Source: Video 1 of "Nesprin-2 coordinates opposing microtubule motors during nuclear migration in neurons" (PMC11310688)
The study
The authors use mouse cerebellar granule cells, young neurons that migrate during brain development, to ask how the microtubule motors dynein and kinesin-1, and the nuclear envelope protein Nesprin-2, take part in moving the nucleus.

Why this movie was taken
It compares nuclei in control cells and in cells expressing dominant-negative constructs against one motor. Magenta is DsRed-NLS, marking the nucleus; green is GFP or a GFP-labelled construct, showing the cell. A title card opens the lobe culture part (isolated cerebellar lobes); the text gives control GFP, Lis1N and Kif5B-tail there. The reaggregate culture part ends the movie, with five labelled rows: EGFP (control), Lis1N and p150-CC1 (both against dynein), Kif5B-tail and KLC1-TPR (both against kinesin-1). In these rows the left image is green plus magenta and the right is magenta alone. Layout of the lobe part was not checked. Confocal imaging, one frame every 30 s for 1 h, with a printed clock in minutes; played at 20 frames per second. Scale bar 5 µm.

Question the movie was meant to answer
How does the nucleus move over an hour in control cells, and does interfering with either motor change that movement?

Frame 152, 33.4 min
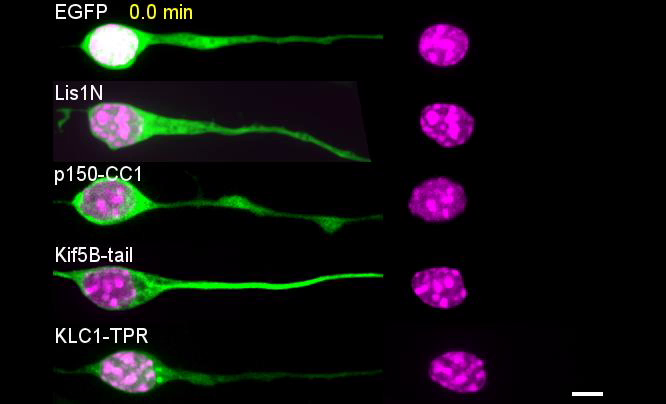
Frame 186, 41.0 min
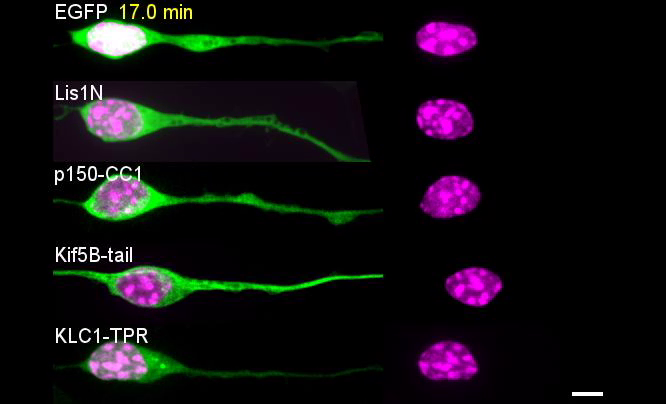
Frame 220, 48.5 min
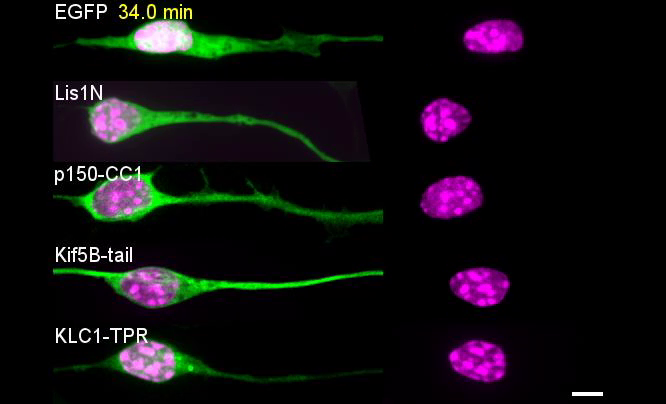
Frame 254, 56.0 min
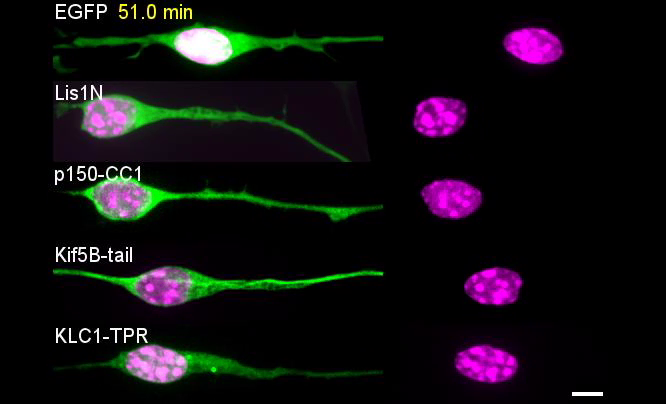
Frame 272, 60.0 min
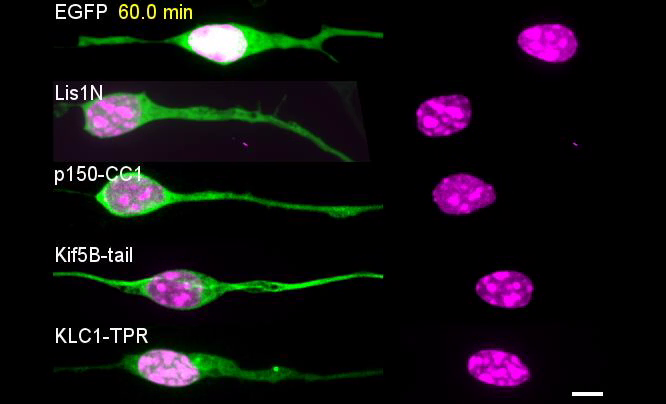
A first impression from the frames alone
Dynein-inhibited nucleus throws out a chromatin-filled lobe, then largely recoils. Seen: after about 55 min with little movement within the cell, the nucleus thrusts a lobe roughly 4 µm long into the process within about a minute. Bright DsRed-NLS patches enter it, cytoplasm fills the process base at the same time, and the lobe then mostly retracts. Inference: a sudden push such as actomyosin squeezing still reaches the nucleus, and dynein may be needed to hold the gain as a ratchet rather than only to start movement. Residual motors pulling from ahead could give the same shape.

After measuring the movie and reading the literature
A stalled neuron's nucleus lunges forward, then recoils
In one young neuron whose dynein motor was blocked, a lobe of the nucleus and a surge of cytoplasm shot into the leading process, carrying the nuclear front 4.7 µm forward in 1.5 minutes, and 69% of that advance was lost over the next 2.5 minutes; one other dynein-blocked neuron did a smaller version twice.

Neurons migrate by moving a bulky nucleus into a thin leading process. The paper asks how dynein and kinesin-1 share that work. In the single p150-CC1 cell shown, where dynein is inhibited, the nucleus makes little progress for most of the hour, then suddenly changes shape.

Seen. Between 56.0 and 57.5 min the nuclear front advances 4.68 µm, the nucleus becomes a waisted dumb-bell (lowest solidity of 605 nucleus-frames in the five rows), and 69% of the gain is lost by the last frame. Chromatin patches travel about 5 µm out and most of the way back, so nuclear material flows rather than tilts. No red leaks into the cytoplasm. In the first frame of the thrust the process base is already swollen ahead of the small nuclear tip; its width doubles, beyond anything in the preceding 113 frames. At the peak the soma rear is notched.

Inferred. The soma is briefly squeezed and relaxes. The Lis1N cell, also dynein-inhibited, does a smaller version at 26 and 35.5 min, giving three events in two of two anti-dynein reaggregate cells. One WT cell in Video 3 contrasts: its nucleus threads a neck, leaves cytoplasm behind, and keeps the step.

Against. Nothing contractile is imaged, and 30 s sampling cannot order cytoplasm and nucleus. Green behind the p150-CC1 nucleus more than doubles by the peak, which a pull from ahead could also give. Process width does not single out the later Lis1N event. Reviews describe granule cells as pulled from the front, with no rear push detected.

The first reader's ratchet idea is not shown. By one measure, with a cut-off chosen afterwards, 3 of 3 fast advances recoil with anti-dynein constructs, but so do 4 of 11 in other cells, including WT and KLC1-TPR. These are one cell per condition, and the movie stops before the p150-CC1 nucleus settles.

The paper scores centroids, not shape, and does not discuss these lobes in the passages read. Fig. 1I carries a bump at about 57 min on the p150-CC1 curve. That curve, and the two kinesin-inhibited curves, look more like my per-frame steps than my cumulative tracks. This is a match by eye, worth checking against source data.

Squeezing of nuclei by actomyosin is known in interneurons (PMC7490296). What is left as new is a reversible, cytoplasm-led nuclear lobe in two dynein-inhibited granule cells: a new case of a known kind, worth counting in many cells with myosin imaged.

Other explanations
1. Pull from ahead by residual dynein, kinesin-1 or leading-process actomyosin: 0.22. For: granule cells are described as pulled from the front; inhibition may be incomplete; green accumulates behind the nucleus by peak advance. Against: cytoplasm fills the process ahead of the lobe and the rear is notched.
2. External compression by an unlabelled neighbour, or sudden cell tension: 0.12. For: neighbours are invisible. Against: distal process swelling stays put; a second cell does it twice.
3. Tilt, focus or registration jump: 0.02. Against: chromatin patches travel 5 µm and back, summed signal is stable, other rows do not jump.
4. Dying or photodamaged cell: 0.04. For: it comes at the end of the hour. Against: shape recovers, no red leak; Lis1N does it mid-movie and carries on.
Not testable here: blebbistatin, myosin imaging, 3D and faster imaging, many cells per condition.

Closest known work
Nearest opened: PMC7490296 (passages), review: actomyosin behind the nucleus squeezes it forward in interneurons (citing Bellion 2005, Schaar and McConnell 2005, Martini and Valdeolmillos 2010), not found at the rear in granule cells. Same: squeeze. Left as new: a reversible, cytoplasm-led lobe in two dynein-inhibited granule cells.
PMC7080992 (passages), review: rear cortical constriction may squeeze the nucleus; granule-cell actomyosin pulls from the front; extensive deformation and rotation (citing Wu 2018). Differs: no reversible lobe under p150-CC1 in passages read.
PMC11790904 (passages): tension-triggered Ca2+ and rear myosin II drive soma translocation in olfactory interneurons. Differs: cell type, dynein intact.
PMC5331215 (passages): drebrin and front actomyosin in granule neurons. Differs: no lobe or recoil in passages read.
PMC6627020 (abstract opening only): deformation and recoil of tumour-cell nuclei in pores. Differs: tumour cells, external pores.
Tsai 2007, Wu 2018 and Martini 2010 did not appear in the searches and were not opened, so earlier description there is not excluded.

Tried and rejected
Duplicate or spliced frames: none. Tilt/focus: rejected. Envelope rupture: no leak seen. 'Unique to this cell': rejected, Lis1N repeats it. 'Recoil unique to dynein block': not sustained, 4 of 11 advances in other cells also recoil. 'A lobe is itself abnormal': rejected, one V3 WT nucleus reaches solidity 0.907 and aspect ratio 2.41. Rear cytoplasm emptied throughout the thrust: not supported, it refills by frame 267. A green-only width profile was confounded by the dark lobe and replaced by max(red, green). Process width does not single out the Lis1N 35.5 min event; that repeat rests on nuclear shape, front tracking and appearance. The V3 bar was measured only in the rescue part (31 px); the WT part is assumed to share it.

